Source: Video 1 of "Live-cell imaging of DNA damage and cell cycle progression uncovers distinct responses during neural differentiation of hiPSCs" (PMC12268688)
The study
The authors built "Focicle", a three-part fluorescent reporter of DNA double-strand breaks and cell cycle phase, put it into human induced pluripotent stem cells (hiPSCs), and differentiated these into neural progenitors and neurons to compare DNA damage responses.

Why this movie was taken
It is the laser microirradiation test in Focicle hiPSCs (identified from file order and supplement title; a companion movie shows neural progenitors). Yellow-green is YPet-53BP1FFR, the foci-forming region of the break-repair factor 53BP1. The reporter also carries mTagBFP2-hGmnn (blue, G2/M) and mRuby3-hCdt1 (red, G1). The grey background appears to be transmitted light. The paper does not identify the small blue dots outside nuclei. Single confocal view, 60x objective. The boxes S1:3 (blue) and S1:4 (yellow) match the 1 × 10 µm regions scanned with a 405 nm laser, without Hoechst or BrdU sensitizer. Methods state one image per minute for 10 min after the scan; no clock is printed and this file's frame interval is uncertain. Scale bar 5 µm.

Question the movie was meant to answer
Does the 53BP1 reporter signal in the nucleus change after laser microirradiation, and if so where and how quickly?

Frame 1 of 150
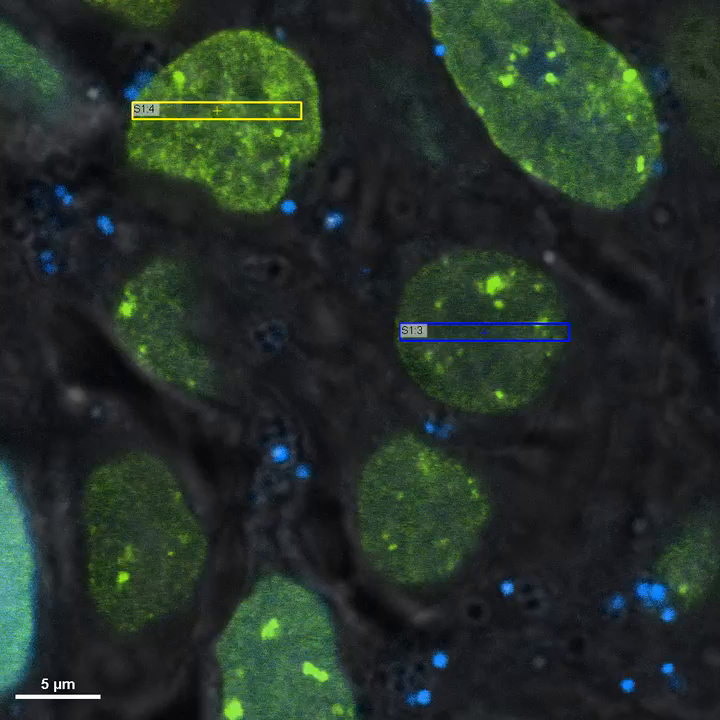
These human stem cell nuclei carry a sensor for broken-DNA chromatin, the 53BP1 foci-forming region. From other work, a double-strand break activates ATM, which phosphorylates H2AX; MDC1 then brings in RNF8 and RNF168, which ubiquitinate H2A. The fragment binds that mark together with methylated H4K20, so mobile reporter should collect on chromatin flanking a break. The 405 nm scan is meant to put damage in a narrow band across two nuclei, leaving their neighbours as unscanned controls.

At present neither target nucleus shows a reporter stripe along its scan region, so the frame is either before the scan or too early for visible recruitment. Most of the reporter is spread through the nucleoplasm, but nearly every nucleus already holds a few bright foci. These are probably spontaneous damage, such as replication stress or breaks inherited through mitosis, though some could be reporter clustering without breaks. The S1:4 nucleus has a brighter, grainier pool, while S1:3 is dimmer with discrete foci, so each is best compared with itself. Geminin is strong in a nucleus at the left edge and clear in the bottom nucleus and the large upper one, suggesting S/G2; both targets carry only a faint tint, and Cdt1 is not evident, so their phase remains uncertain.

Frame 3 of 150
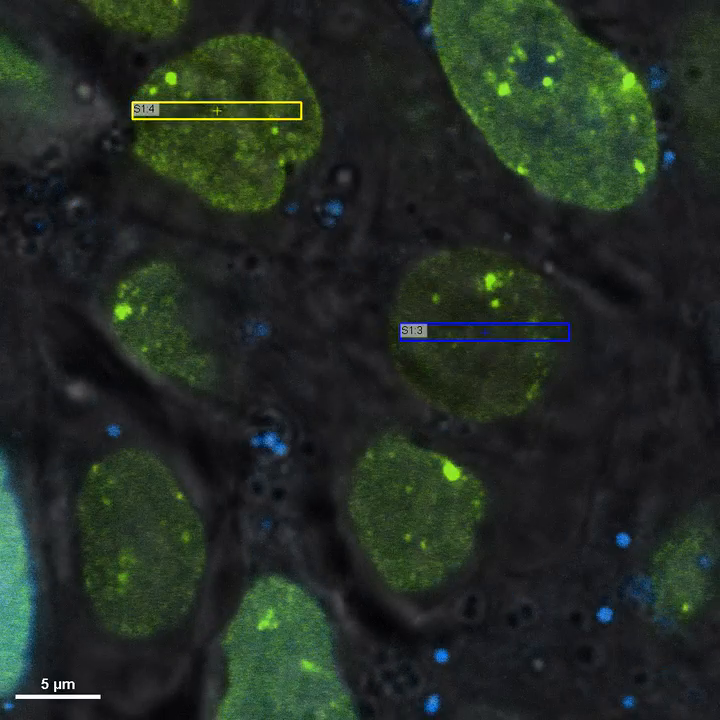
The two target nuclei have probably just been hit by the 405 nm laser, and their break-response chromatin has not yet gathered visible reporter. Diffuse 53BP1 fragment drops across the whole nucleus by about a quarter in S1:4 and two fifths in S1:3, against roughly a tenth or less in most unscanned neighbours. The targets' faint geminin-channel tint disappears altogether, while weak tint elsewhere only fades; violet light excites mTagBFP2 directly, so this is the expected pattern. The selectivity points to bleaching by the scan rather than protein loss. A narrow scan can dim a whole nucleus if mobile reporter diffuses through the band, and scattered light may add to it. Frame 1 was therefore most likely before the scan.

The larger pre-existing foci away from the bands persist, as expected for reporter held on chromatin, whereas a small one at the edge of S1:3's band is no longer visible, either bleached or out of plane. No stripe has formed, which fits the time needed for RNF168-dependent ubiquitination. The unscanned nucleus below S1:3 shows a newly bright focus at its rim, probably moved into the confocal plane, so single foci are weak evidence of laser damage.

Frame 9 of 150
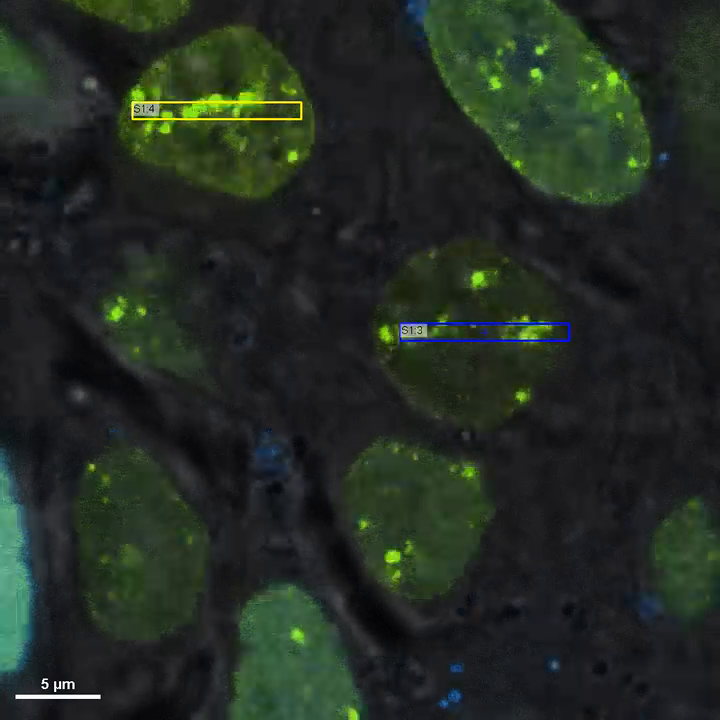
Both scanned nuclei are now gathering the 53BP1 fragment on chromatin along their laser tracks, the first local response to the damage. In S1:4, separate foci appeared along the band first, then brightened and partly merged into an uneven row. S1:3 lagged, with only faint signal at first and now a patchy cluster toward one end plus a focus at the opposite nuclear edge, in line with the band. The delay after bleaching fits stepwise build-up of RNF168-dependent ubiquitin marks. The gaps probably reflect uneven breaks or chromatin density, and S1:4's larger reporter pool may make its response visible sooner.

Part of S1:4's row now lies just outside its box, and S1:3's edge focus lies beyond its box. Both nuclei have shifted, so the reporter probably moves with the damaged chromatin. Unscanned nuclei also gain and lose single foci, notably the one below S1:3, but none forms a line. The alignment, rather than focus number, therefore points to laser-induced recruitment.

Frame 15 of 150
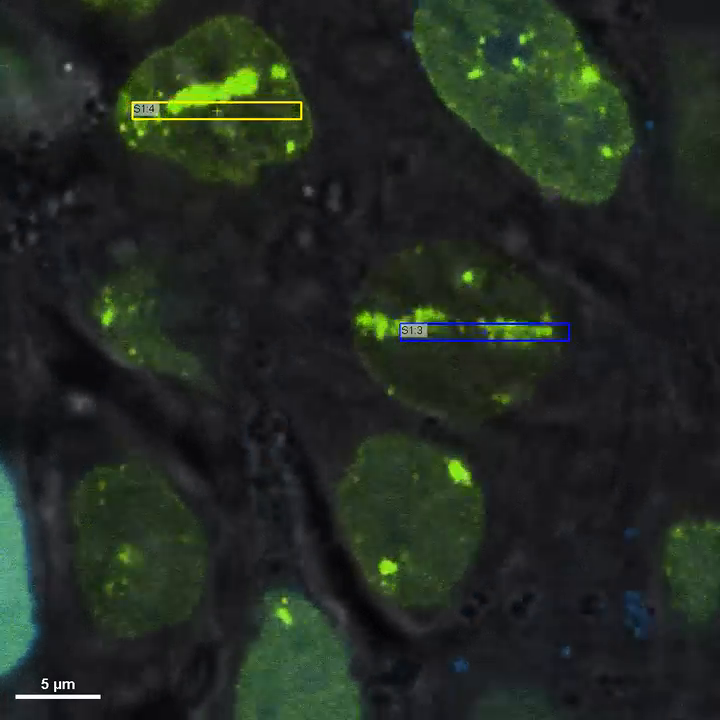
The damaged chromatin in both scanned nuclei is still loading 53BP1 fragment, and the separate foci are joining into tracks. In S1:4 they brighten and fuse into an almost continuous thick bar. S1:3 still trails: its edge focus grows inward, new patches fill part of the middle, and a broken line now spans most of the nucleus. This filling-in means that some earlier gaps were slower-loading chromatin rather than undamaged stretches. RNF168 probably spreads ubiquitin marks between neighbouring breaks, though clustering of damaged domains could also merge foci.

S1:4's bar has tilted by about 10° and moved mostly clear of its box, further than the focus at the nuclear edge. The nucleus is also becoming longer than it is wide, and the deep notch it had before the scan has largely smoothed out. It is therefore probably deforming, not just drifting, and carrying bound reporter with it. S1:3's two off-track foci have weakened, perhaps because the track competes for a limited reporter pool, but a focal shift is equally possible. Unscanned nuclei still form no line, although the one below S1:3 has a larger rim focus.

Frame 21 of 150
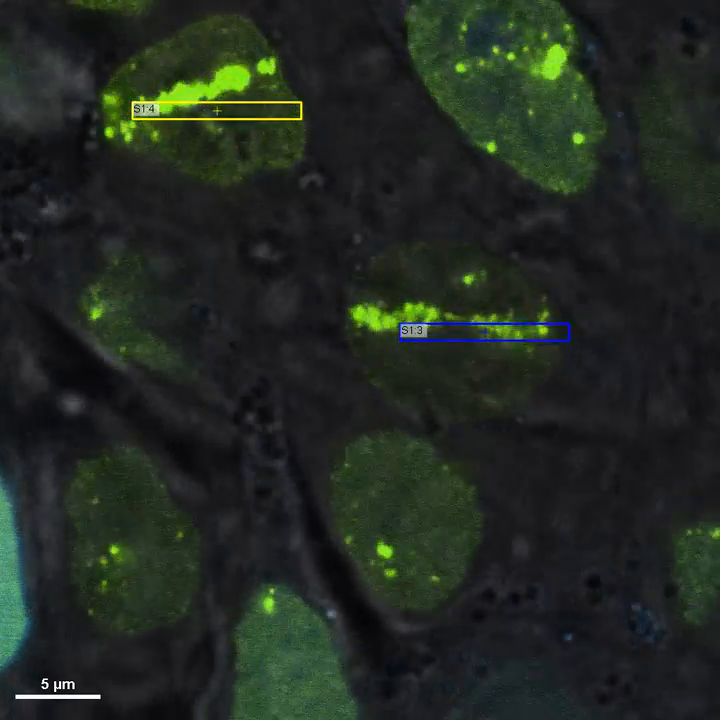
The damaged chromatin in both scanned nuclei is now consolidating more than claiming new ground. In S1:3 the 53BP1 fragment has thickened into a nearly continuous beaded bar over the half nearest the original edge focus, while the other half stays granular and only a thin thread joins them. Uneven loading along one laser line suggests that break density, chromatin compaction or depth in the confocal plane differs locally. S1:4's bar keeps its bright core, and reporter clusters strengthen at the nuclear edge near its lower end as the nucleus lengthens that way.

Off-track foci in both nuclei fade or disappear, which fits competition for reporter but also nuclear movement through the focal plane. The unscanned nucleus below S1:3 favours caution: its large rim focus vanished abruptly, more like loss from the plane than repair. Another unscanned nucleus, beside S1:3, gains one large cluster as it moves and changes shape, yet no line.

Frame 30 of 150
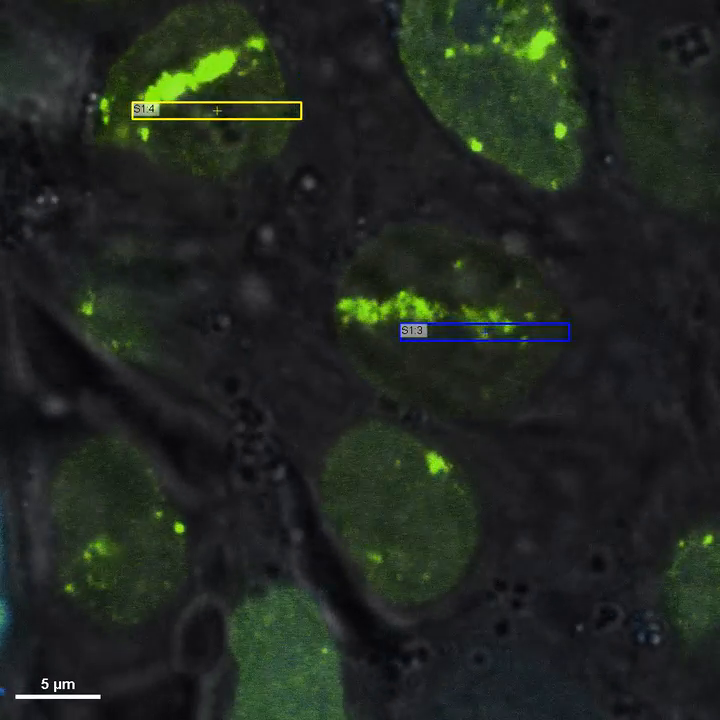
The damaged chromatin in both scanned nuclei is now holding its 53BP1 fragment rather than recruiting much more, so the response seems close to a plateau. S1:4 keeps a compact, solid bar that steepens as one piece, probably because the nucleus is rotating or deforming around chromatin-bound reporter. S1:3 remains clustered: its stronger half broadens into ragged, touching grains, while the weaker half gathers patches near mid-nucleus and loses signal toward its far end. This could be local chromatin rearrangement or a tilt of the track through the confocal plane.

Both nucleoplasms keep losing diffuse reporter beside the bright tracks, by about a fifth in this interval against 5–12% in the unscanned nuclei. Imaging bleach is shared by all of them, so the extra loss fits continued capture of mobile fragment by damage, though focal movement could add to it. Scanned and unscanned nuclei shift in a similar direction, so some displacement from the boxes is shared drift, not only the deformation stressed earlier. Below S1:3, the unscanned nucleus regains a large rim focus as its lower focus fades, strengthening the case for focal-plane movement. Unscanned nuclei still lack a laser-like track.

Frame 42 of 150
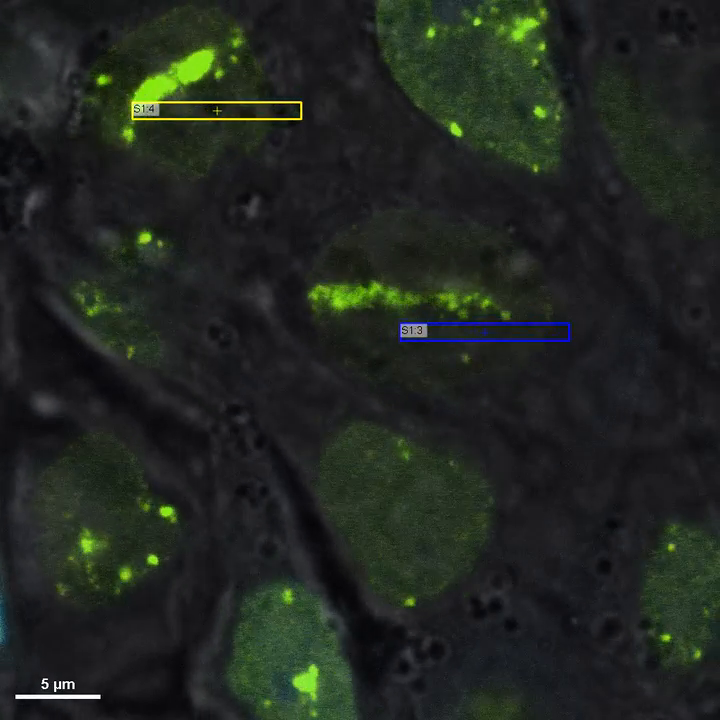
The damaged chromatin in both scanned nuclei is now reorganising while it keeps its bound 53BP1 fragment, with no sign of release, so the plateau holds. In S1:4 the ragged bar gradually compacts into two thick, rounded lobes with a notch between them, while small foci remain beyond its ends. Neighbouring damage domains are probably coalescing; in other work 53BP1 compartments can fuse in a droplet-like way, though display saturation may exaggerate the smoothness. S1:3 stays granular, but its ragged half narrows and the thin mid-nuclear link fills in, giving a straighter, more continuous track. Alignment of the track with the focal plane could contribute.

Both tracks travel with their nuclei as these shift away from the boxes, supporting attachment to chromatin. Among unscanned cells, the nucleus below S1:3 loses its large rim focus in steps, while the geminin-tinted bottom nucleus gains a large compact cluster. Movement through the focal plane could explain both, and neither forms a track.

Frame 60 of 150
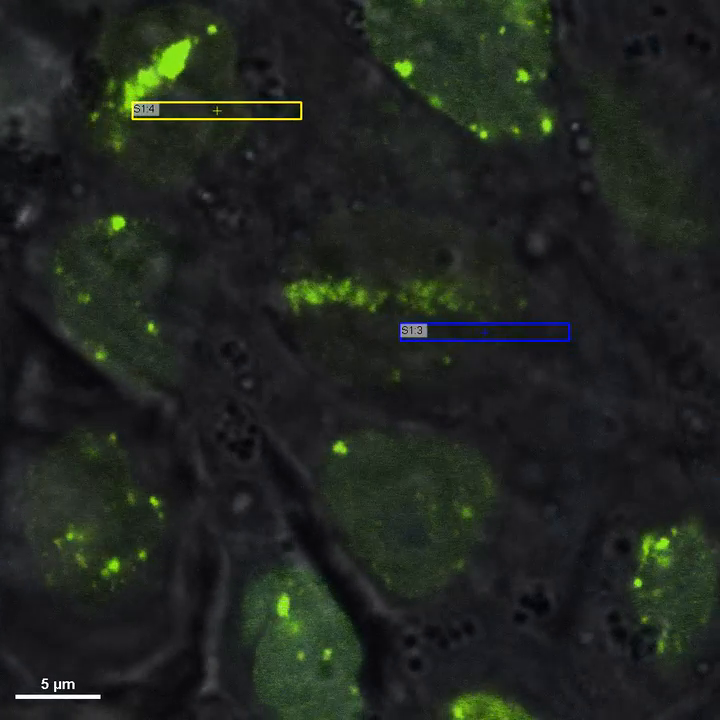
The damaged chromatin in both scanned nuclei still holds 53BP1 fragment, but the tracks are becoming less compact in this plane. S1:4's lower lobe narrows and breaks into grains while the upper lobe stays solid, so the coalescence I inferred earlier was not a lasting fusion of the whole bar, and may partly have reflected depth and saturation. S1:3's track dims gradually along both halves, by about a quarter in all, and its mid-nuclear link reopens as a gap between two granular domains.

Early reporter release is possible, but unscanned nucleoplasms dim by about 10–30% over the same interval, so imaging bleach and focal movement could account for much of the loss, and neither scanned nucleoplasm clearly brightens as freed reporter would predict. Focal movement is plainly under way: the unscanned nucleus below S1:4 shows a broader profile, another enters at the bottom edge, and the geminin-tinted nucleus's large cluster shrinks as other foci appear. Both tracks keep shifting with their nuclei, and the unscanned nuclei, even the one at the right edge that gains clusters, still form no laser-like line.

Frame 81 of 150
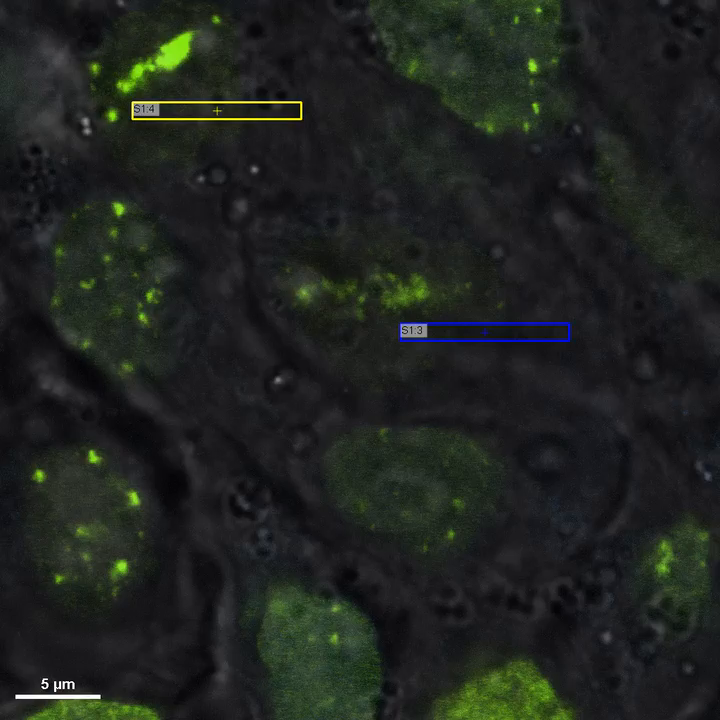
The damaged chromatin in both scanned nuclei still retains 53BP1 fragment, but different parts of each track now dominate. In S1:3 the formerly stronger half gradually fades to sparse grains while the mid-nuclear part clusters and becomes brightest. Release spread evenly along the track would not produce this reversal, so the track is probably tilting through the confocal plane, though faster local release remains possible. Some of the unevenness I earlier put down to loading may therefore have been depth. S1:4 keeps its solid upper lobe as the lower arm thins, and scattered reporter beyond that arm gathers into compact foci.

Late in the interval large foci vanish from one unscanned nucleus after another: first the nucleus at the bottom edge, then, one image later, the geminin-tinted nucleus beside it. Such near-synchrony favours a shared focal shift over repair. The unscanned nucleus below S1:4 instead gains many small foci progressively; other chromatin entering the plane, or new imaging-induced damage, could explain them. No unscanned nucleus forms a laser-like track.

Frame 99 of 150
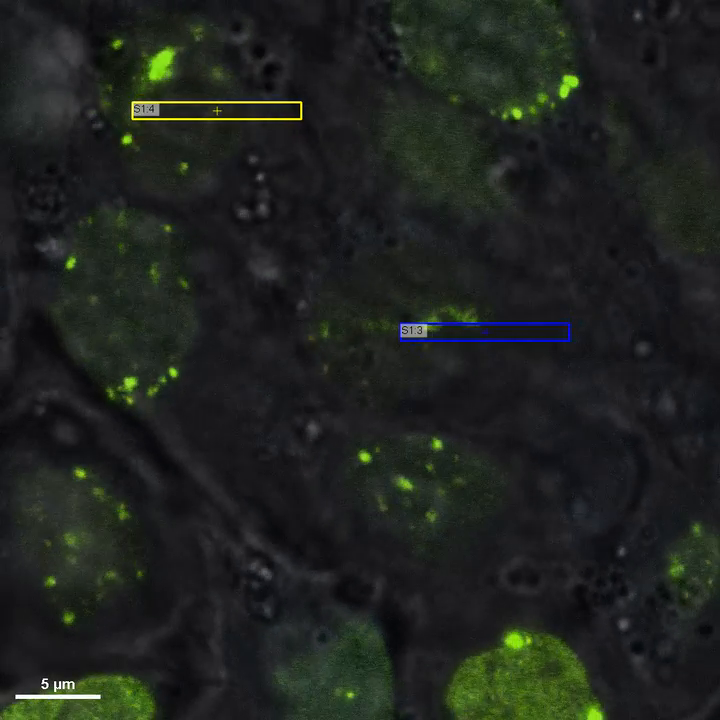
The damaged chromatin in both scanned nuclei still holds 53BP1 fragment, but less of each track remains visible. S1:4's lower arm thins and breaks up first, then the solid lobe shortens to one compact body about 2 µm long with a few separate foci. S1:3's outer half fades to faint grains, while its mid-nuclear part, briefly brighter again, narrows to a ragged strip that moves with the nucleus. Repair with reporter release would shrink tracks like this, yet both nucleoplasms stay dim.

The unscanned cells again favour movement through the plane. A faint patch of diffuse reporter without foci gradually grows below the upper nucleus, from about 10 to 45 µm²; its soft, irregular edge leaves open whether it is a nucleus or a cell body coming into focus. The nucleus below S1:3 gains bright foci in steps, and a large cluster returns abruptly in the bottom-edge nucleus. The nucleus below S1:4 loses interior foci while others line its lower rim, which weakens my suggestion of accumulating imaging damage there. The upper nucleus also develops a rim row of foci, but this curves along the nuclear edge, unlike a straight laser track.

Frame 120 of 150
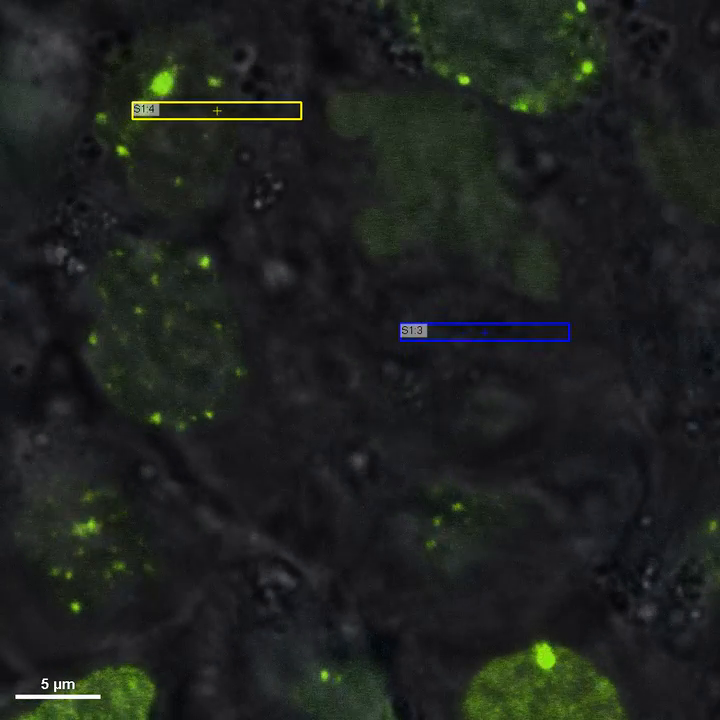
The S1:3 nucleus has probably carried its damaged chromatin out of the confocal plane, so losing its track is not good evidence of completed repair. The last strip breaks into sparse grains that shift with the cell and then disappear, while the unscanned nucleus just below shrinks in profile and loses foci over the same period. Repair could contribute, but its share cannot be read here. S1:4 still retains 53BP1 fragment in one compact body, smaller and rounder now, with separate foci nearby, so visible binding persists on part of its damaged chromatin.

The focus-free patch between them begins to bleb. Around frame 114 it pushes out one rounded bulge filled with diffuse reporter, draws it back by the next image, and at frame 120 shows several bulges at once, its profile now about twice that at frame 99. Reporter entering bulges like these suggests that it is loose in the cytoplasm rather than held in a nucleus. Nuclear envelope breakdown at mitotic entry could release it, and in other cells phosphorylation during mitosis keeps 53BP1 off damaged chromatin (PMC6751209), which would fit the lack of foci. No condensed chromosomes are resolved, and a leaky dying cell could look similar, so this remains a guess.

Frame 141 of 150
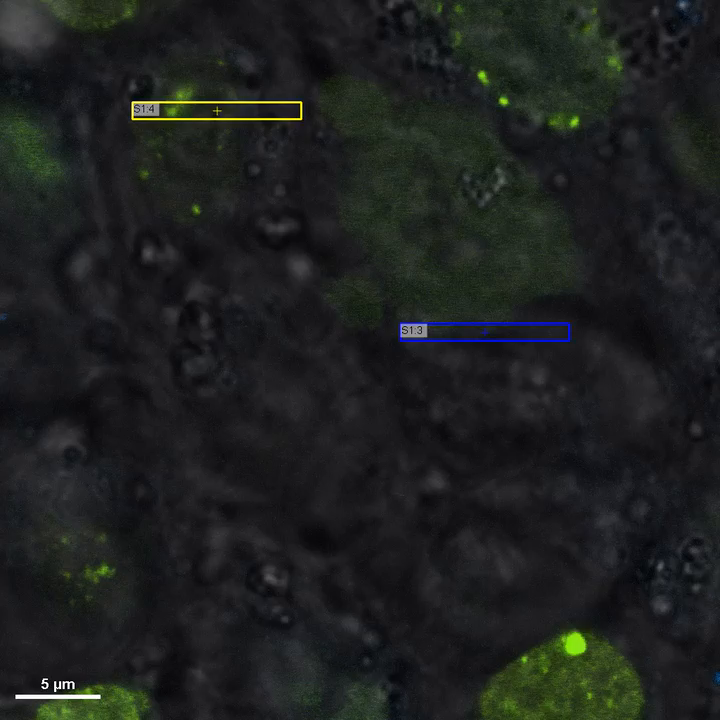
The unscanned cell between the targets is now blebbing vigorously, as a cell whose nuclear contents have spilled into its cytoplasm would. Its diffuse 53BP1 fragment fills rounded bulges up to about 5 µm across, most of them seen in only one or two successive images before they are drawn in or replaced, and then a broad body with darker patches and granules inside it. The bulges carry a slight geminin-channel tint that the bottom-edge nucleus lacks, which would fit S, G2 or M, although cytoplasmic autofluorescence could add to it. Mitosis would also explain the near absence of foci, but no chromosomes or division are resolved. Pluripotent human cells can bleb without dividing or dying, and apoptotic blebs differ mainly in retracting more slowly (PMC6414319), so apoptosis with a leaky envelope is not excluded.

S1:4's damaged chromatin keeps its compact reporter body for the first two thirds of the interval, then fades stepwise over the last few images to faint streaks. This loss does not establish repair: the unscanned nucleus just below shrinks steadily in profile and vanishes with all its foci, while nuclei at the top and left edges come into view. Movement through the plane probably dominates, though some release is possible. S1:3's track does not return.

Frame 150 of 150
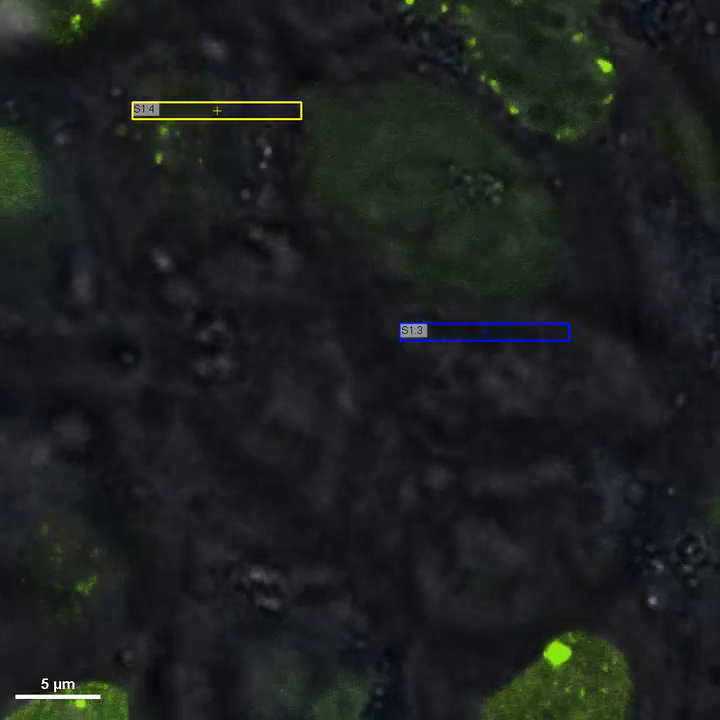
The S1:4 nucleus is probably still leaving the confocal plane, so the final loss of its damage track says little about repair. Its diffuse reporter fades together with the last streaks and the outlying foci, leaving a few small spots near one side, whereas repair should return 53BP1 fragment to the nucleoplasm. General bleaching is not enough to explain it, because the bottom-edge nucleus keeps its large, bright cluster and the upper nucleus its rim foci. The top-left nucleus meanwhile gains foci as more of it enters view.

The unscanned cell between the targets bulges on both sides, then draws the bulges in and becomes a smooth oval, still without foci. Retraction without fragmentation fits cortical blebbing in a living, possibly mitotic cell. It does not exclude early apoptosis, because apoptotic blebs of human embryonic stem cells also retract, taking about 64 s against 22 s for non-apoptotic ones (PMC6414319), and images of uncertain spacing cannot separate the two. Chromosomes and division remain unseen.

Overall, the movie supports delayed recruitment along both laser tracks followed by a plateau, but it does not resolve when repair ends.

